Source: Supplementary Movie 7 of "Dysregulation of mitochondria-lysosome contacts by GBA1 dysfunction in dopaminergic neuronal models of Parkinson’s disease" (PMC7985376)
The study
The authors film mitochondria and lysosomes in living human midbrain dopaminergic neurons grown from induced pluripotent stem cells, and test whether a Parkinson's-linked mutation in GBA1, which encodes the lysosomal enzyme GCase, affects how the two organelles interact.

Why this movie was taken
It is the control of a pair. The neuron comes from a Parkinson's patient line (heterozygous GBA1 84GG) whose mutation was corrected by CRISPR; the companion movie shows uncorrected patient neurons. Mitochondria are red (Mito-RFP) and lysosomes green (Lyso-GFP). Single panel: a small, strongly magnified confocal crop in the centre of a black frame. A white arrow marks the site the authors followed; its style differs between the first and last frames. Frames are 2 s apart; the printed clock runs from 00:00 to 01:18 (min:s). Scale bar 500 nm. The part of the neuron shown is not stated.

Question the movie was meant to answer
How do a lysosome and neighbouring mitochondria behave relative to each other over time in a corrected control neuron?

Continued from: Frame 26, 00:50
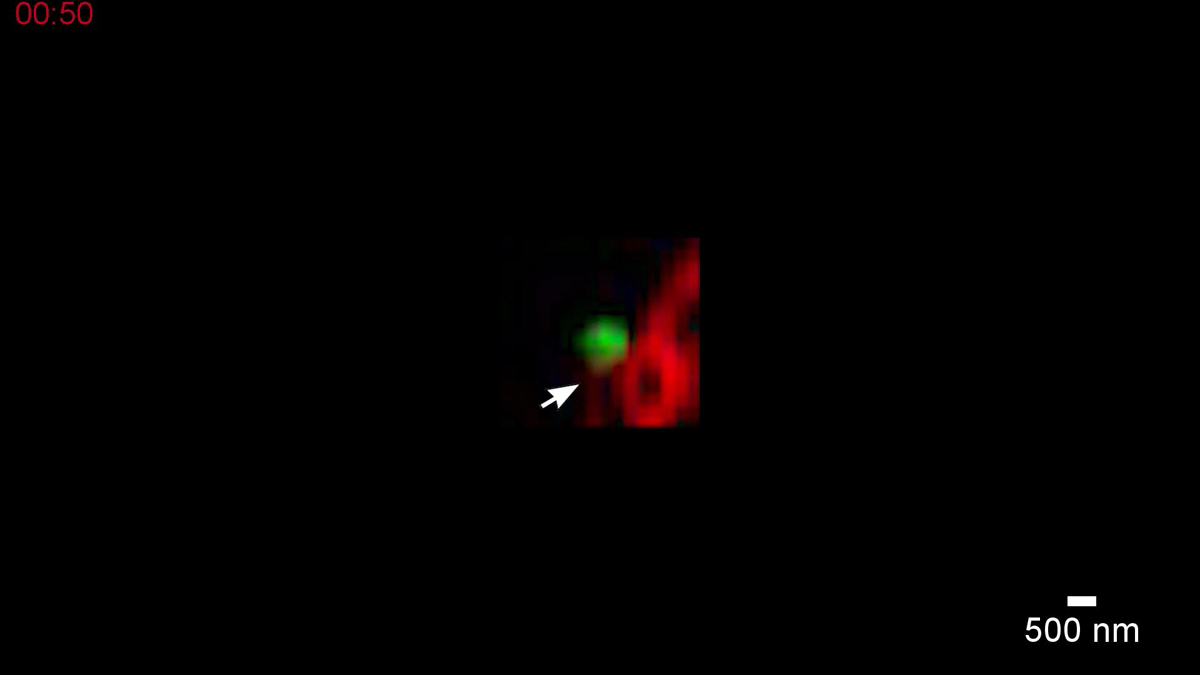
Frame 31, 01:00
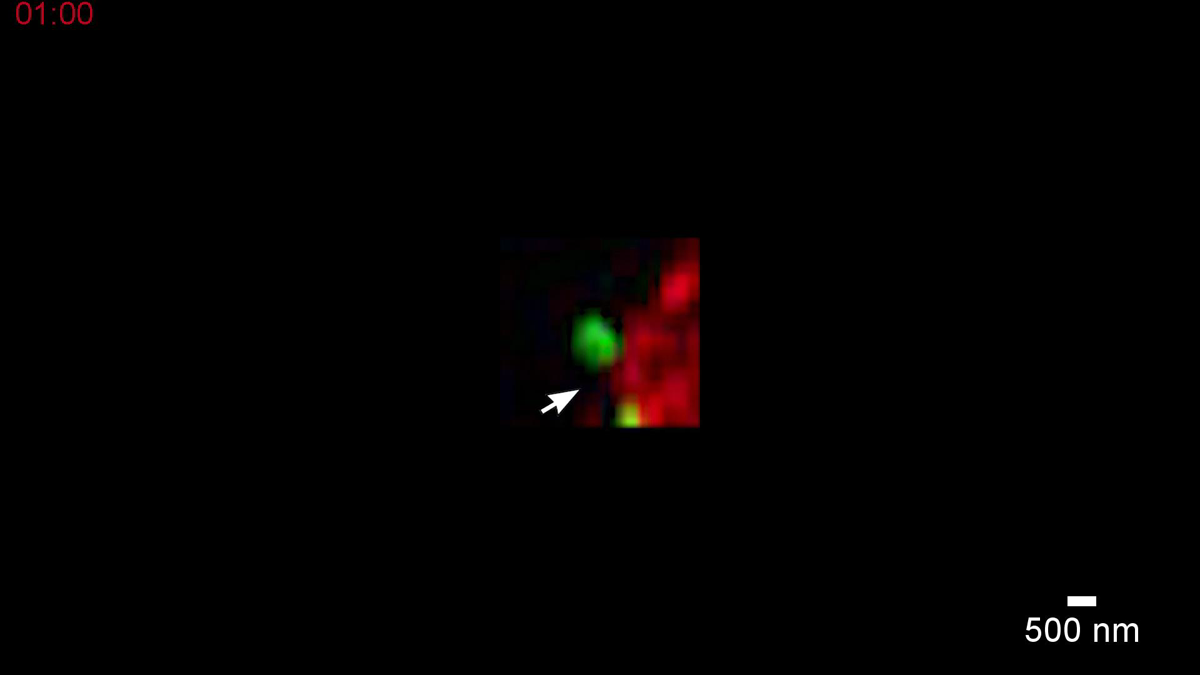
The marked lysosome stays beside the mitochondria, but the side facing them changes. Mito-RFP in its lower edge is largely gone by 00:52, and by 01:00 the slender mitochondrion has faded just below it, although a dim shaft remains farther down. Either the original contact has loosened or the slender mitochondrion's end has left the focal plane. By then the lysosome has drifted about 0.15 µm away from its 00:50 position, yet the loop has broadened toward it and the two meet along the lysosome's flank. A tether that slides or re-forms would explain this, as would confinement. Lyso-GFP dims sharply at 00:56 and recovers by 01:00, a second excursion out of focus without departure.

The upper mitochondrial arm thins from 00:54 and by 00:58 ends in a bright bead joined to the loop by Mito-RFP only about half as bright. The narrowing persists to 01:00, so fission is possible, but a similar dimming at 00:36–00:38 recovered. It also lies well clear of the marked lysosome, so this lysosome is unlikely to be marking a division site there. The loop's opening blurs and fills in, suggesting tilting or overlapping mitochondria.

Another lysosome appears over the loop's lower edge at 01:00, strongly overlapping Mito-RFP; one frame cannot tell contact from passage.

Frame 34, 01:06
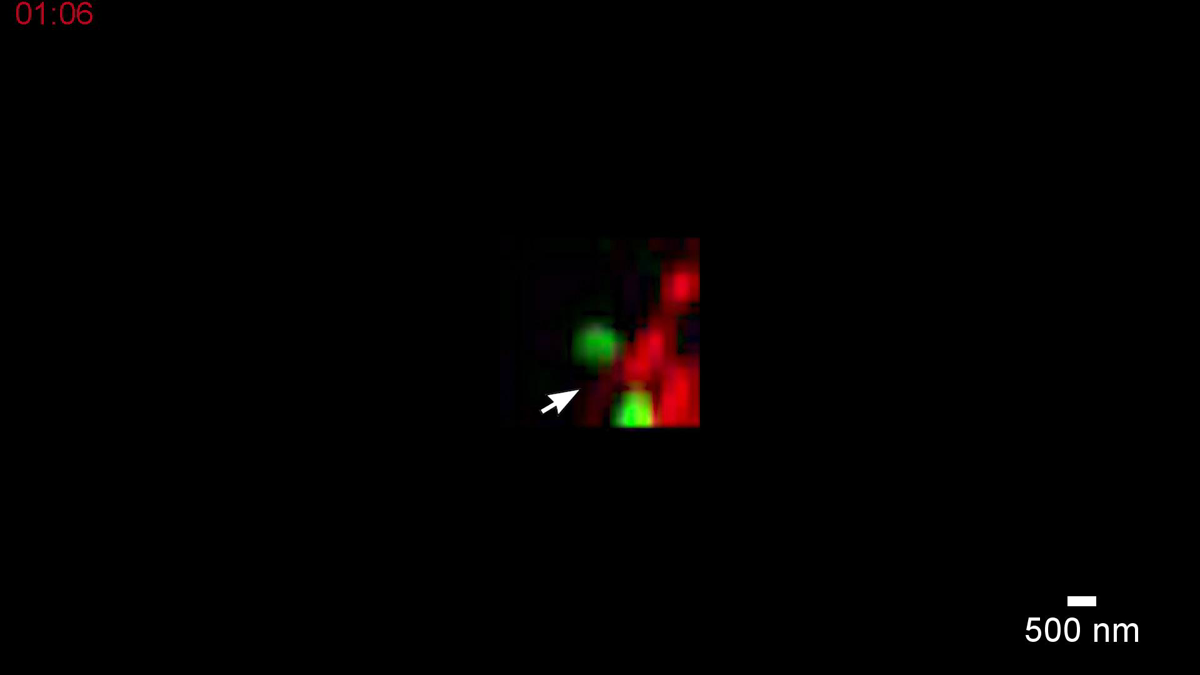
The marked lysosome holds its place, moving only about 0.1 µm, while the mitochondria rearrange beside it again. A thin dark gap opens along its flank at 01:02, but by 01:04 the two edges meet, and at 01:06 they still touch at its lower side. Such brief loosening without departure fits a flexible tether, though confinement or small focus changes would look the same, and Lyso-GFP dims at the end.

The broad mitochondrial mass resolves by 01:06 into two roughly parallel rods. The nearer one passes the lysosome and runs toward the bead, still joined by weak Mito-RFP, which argues against completed fission. The loop favoured earlier as one curled mitochondrion may therefore have been separate, overlapping mitochondria, or has unfolded.

The lower lysosome persists, grows brighter and larger in view, and extends about 0.25 µm farther in between the rods. It is probably moving into the crop and into focus. Its overlap with Mito-RFP narrows to its borders, suggesting it lies against the mitochondria instead of inside one.

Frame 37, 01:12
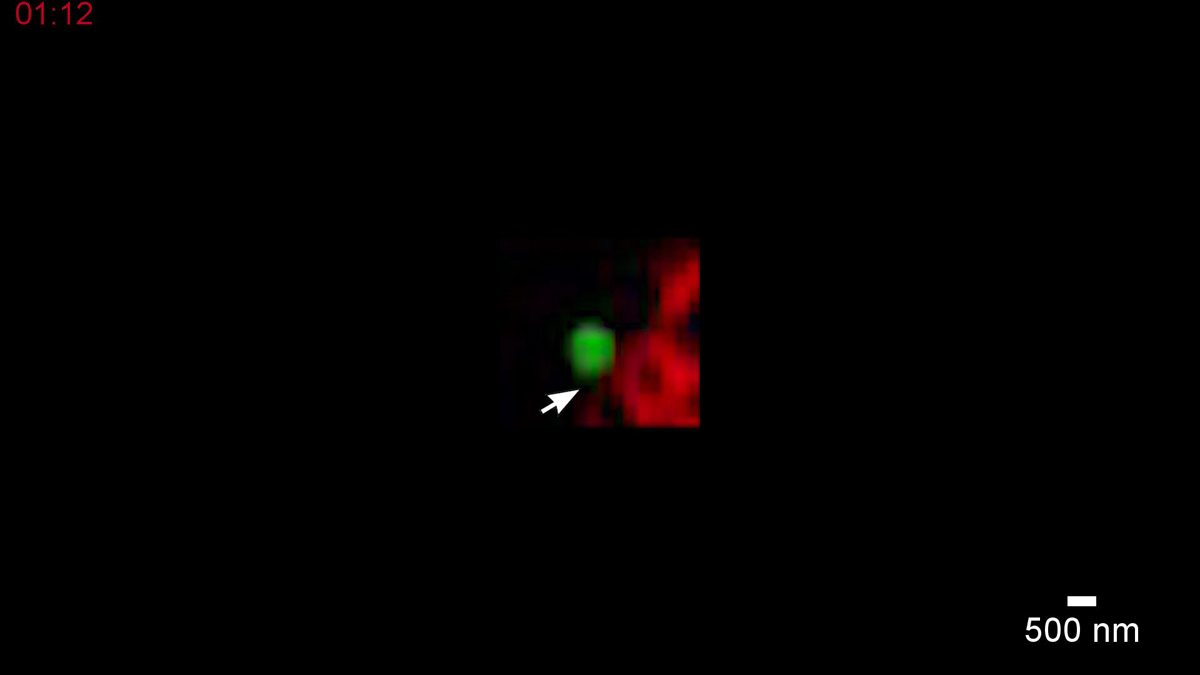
The second, brighter lysosome ends its brief association, while the marked one stays. The lower lysosome is gone by 01:08 although Mito-RFP still fills its site. It was in view for under 10 s, so it was probably passing through and has left the crop or focal plane. The marked lysosome moves only about 0.15 µm, slightly away from the mitochondria. Its lower flank touches them at 01:08, and by 01:12 a thin, dim gap lies along much of that side, no larger than earlier loosenings that closed again. The slender mitochondrion remains dimly visible below it. A flexible tether or confinement still fits; release is not shown.

The two mitochondrial rods round up again by 01:08, and a central opening reappears at 01:10, less distinct at 01:12. The loop therefore probably neither unfolded nor came apart at 01:06; a tilt or focus shift may have shown only its sides, although overlapping mitochondria remain possible. The upper arm is still thin near the ring at 01:08 but thickens by 01:10 and remains joined, if dimmer, at 01:12, further weakening the case for fission.

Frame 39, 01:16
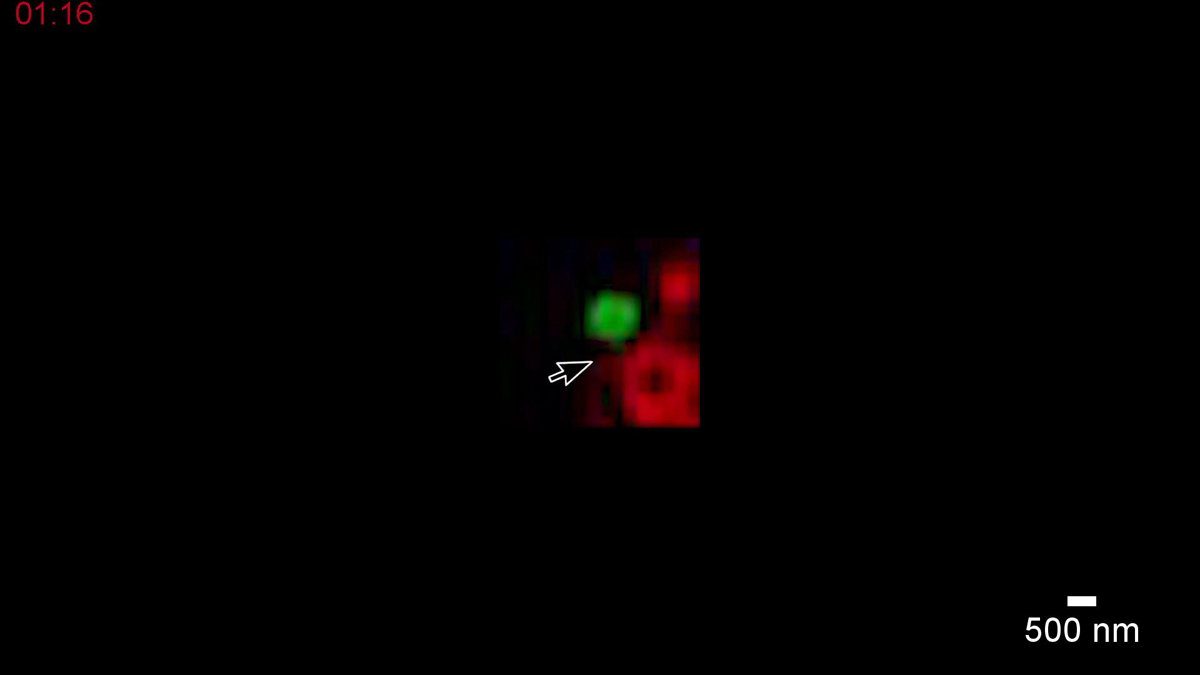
The marked lysosome now breaks from its long-held position, the strongest sign of release so far. At 01:14 it has barely moved and its lower flank overlaps Mito-RFP. By 01:16 it has jumped almost 0.6 µm along and away from the mitochondrial ring, leaving a dark gap of about 0.2 µm. It also clears the upper end of the slender mitochondrion, whose dim shaft stays where it was. The ring stays put to within 0.01 µm and Lyso-GFP stays bright, so neither drift nor a focus change explains this step, unlike earlier loosenings. Roughly 0.3 µm/s fits motor-driven transport after a tether lets go, perhaps through Rab7 GTP hydrolysis, though neither is visible. The authors' arrow also turns from filled to open, probably marking this separation: in their wild-type movie the same change comes as a lysosome shifts off its mitochondrion.

A weak Lyso-GFP protrusion still points toward the ring, and much of the movement is sideways, so a sliding or stretched contact remains possible. If this is release, the association lasted about 70 s or slightly more, with possible interruptions. Stable contacts in other cells last about 60 s on average [PMC11772484].

The upper arm is again a bead joined to the ring only by dim Mito-RFP, so fission is reopened but not shown.

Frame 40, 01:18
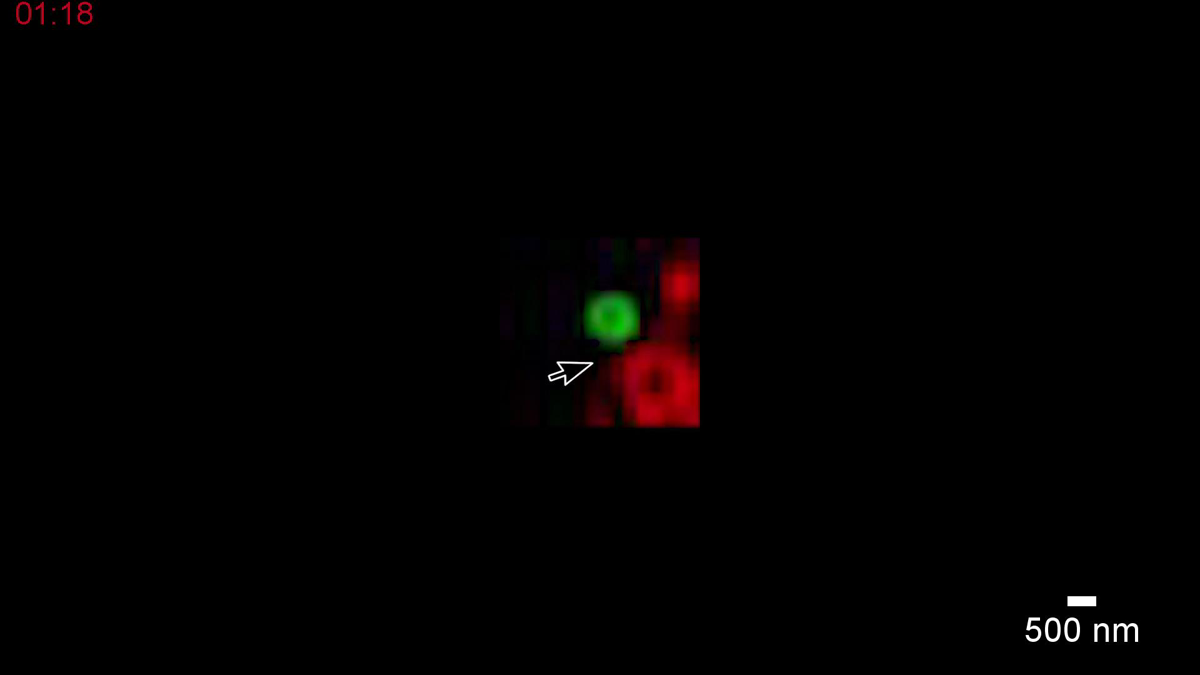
The marked lysosome stays where its jump left it, so the movie ends with the pair apart by a small margin. Lyso-GFP holds its new position to within about 0.05 µm and the mitochondrial ring is still, so the step at 01:16 was not a one-frame flicker. The lysosome does not travel on, however. A short motor-driven step or elastic recoil as a tether let go would both fit, so the speed noted earlier is weak evidence for sustained transport. The weak protrusion toward the ring keeps about the same length instead of retracting, so a residual contact cannot be excluded. Lyso-GFP now forms a slightly brighter rim around a dimmer centre, as expected if the marker sits mainly in the lysosome's outer membrane; the lysosome is therefore intact and well focused.

Overall, the lysosome stayed beside the mitochondria, the slender one it first overlapped and its reshaping neighbours, for about 70–74 s and then separated, without merging or being visibly engulfed. The lower figure allows for the identical opening images. The pair was already together at 00:00, so this is a minimum for their association, though not proof of one unbroken tether. The bead remains linked to the ring by dim Mito-RFP, so fission is still unproven.

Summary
Lysosomes degrade cellular material, and mitochondria supply ATP and buffer calcium. In other cells, GTP-bound Rab7 holds them in transient contacts, and TBC1D15, recruited by mitochondrial Fis1, promotes release [PMC11772484]. Neither Rab7 nor TBC1D15 is visible here.

In this corrected neuron, one lysosome already overlapped a slender mitochondrion's end at 00:00. Most overlap was lost by 00:06, but the lysosome stayed close to the slender mitochondrion and a thicker neighbour. It held roughly the same place while the thicker mitochondrion hooked (00:20), arched (00:24) and straightened (00:30). The slender one leaned into its neighbours at 00:20–00:28, then reappeared in its old place as a fading shaft and overlapped the lysosome again at 00:36–00:38 and 00:48–00:50. Narrow gaps to the thicker mitochondrion or the loop below opened at 00:30, 00:40, 01:02 and 01:12 and closed again, some probably exaggerated by focus changes. The lower mitochondria formed a loop, best resolved as a ring at 00:38–00:44. Between 01:14 and 01:16 the lysosome jumped almost 0.6 µm, and it remained about 0.2 µm from the ring at 01:18. Prolonged closeness followed by an abrupt step fits tethering and release, though confinement followed by motor-driven movement would also fit.

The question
The lysosome stays beside neighbouring mitochondria for at least 70–74 s, the lower figure allowing for identical opening images, then separates by a small margin without merging or visible engulfment. The movie answers the question partly. Association is shown from 00:00 through 01:14, especially when the mitochondria reshape at 00:16–00:24; separation is shown at 01:16–01:18, when the arrow becomes open. True tethering is below the resolution, the starting time is unknown, and the slender mitochondrion is too faint to prove that it was touched throughout. Only two frames follow the jump, and a weak Lyso-GFP protrusion still points toward the ring, so lasting release is unproven. In the companion patient movie the lysosome stays among mitochondria and its arrow stays filled to the end at 01:56, so no release is marked there. That agrees in direction with the longer contacts reported for GBA1-mutant neurons [PMC11772484], but one pair per genotype cannot show what the mutation changes.

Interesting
The marked lysosome persists, while another overlaps mitochondria for under 10 s (01:00–01:06). Lysosomes may differ in Rab7 state or cargo, or the second may simply have passed through. Confidence is low. Tracking many pairs in three dimensions with a split-GFP contact reporter and a Rab7-GTP sensor would test this.

A mitochondrial ring with a tail-like arm recurs near the lysosome. Elsewhere, such lasso shapes accompany oxidative stress or uncoupling [PMC12377718], but overlapping mitochondria could look alike. I am fairly confident of the ring outline, not of one closed organelle. Volume super-resolution imaging, a membrane-potential dye and correlative electron microscopy would help.

The upper mitochondrial arm narrows to a bead (00:58–01:06), rejoins by 01:10 and narrows again by 01:16, away from the marked lysosome. This could be reversible constriction without this lysosome, or tilting through focus. Fission is unlikely to have completed. Labelled Drp1, an outer-membrane marker and matrix photoactivation would distinguish these.

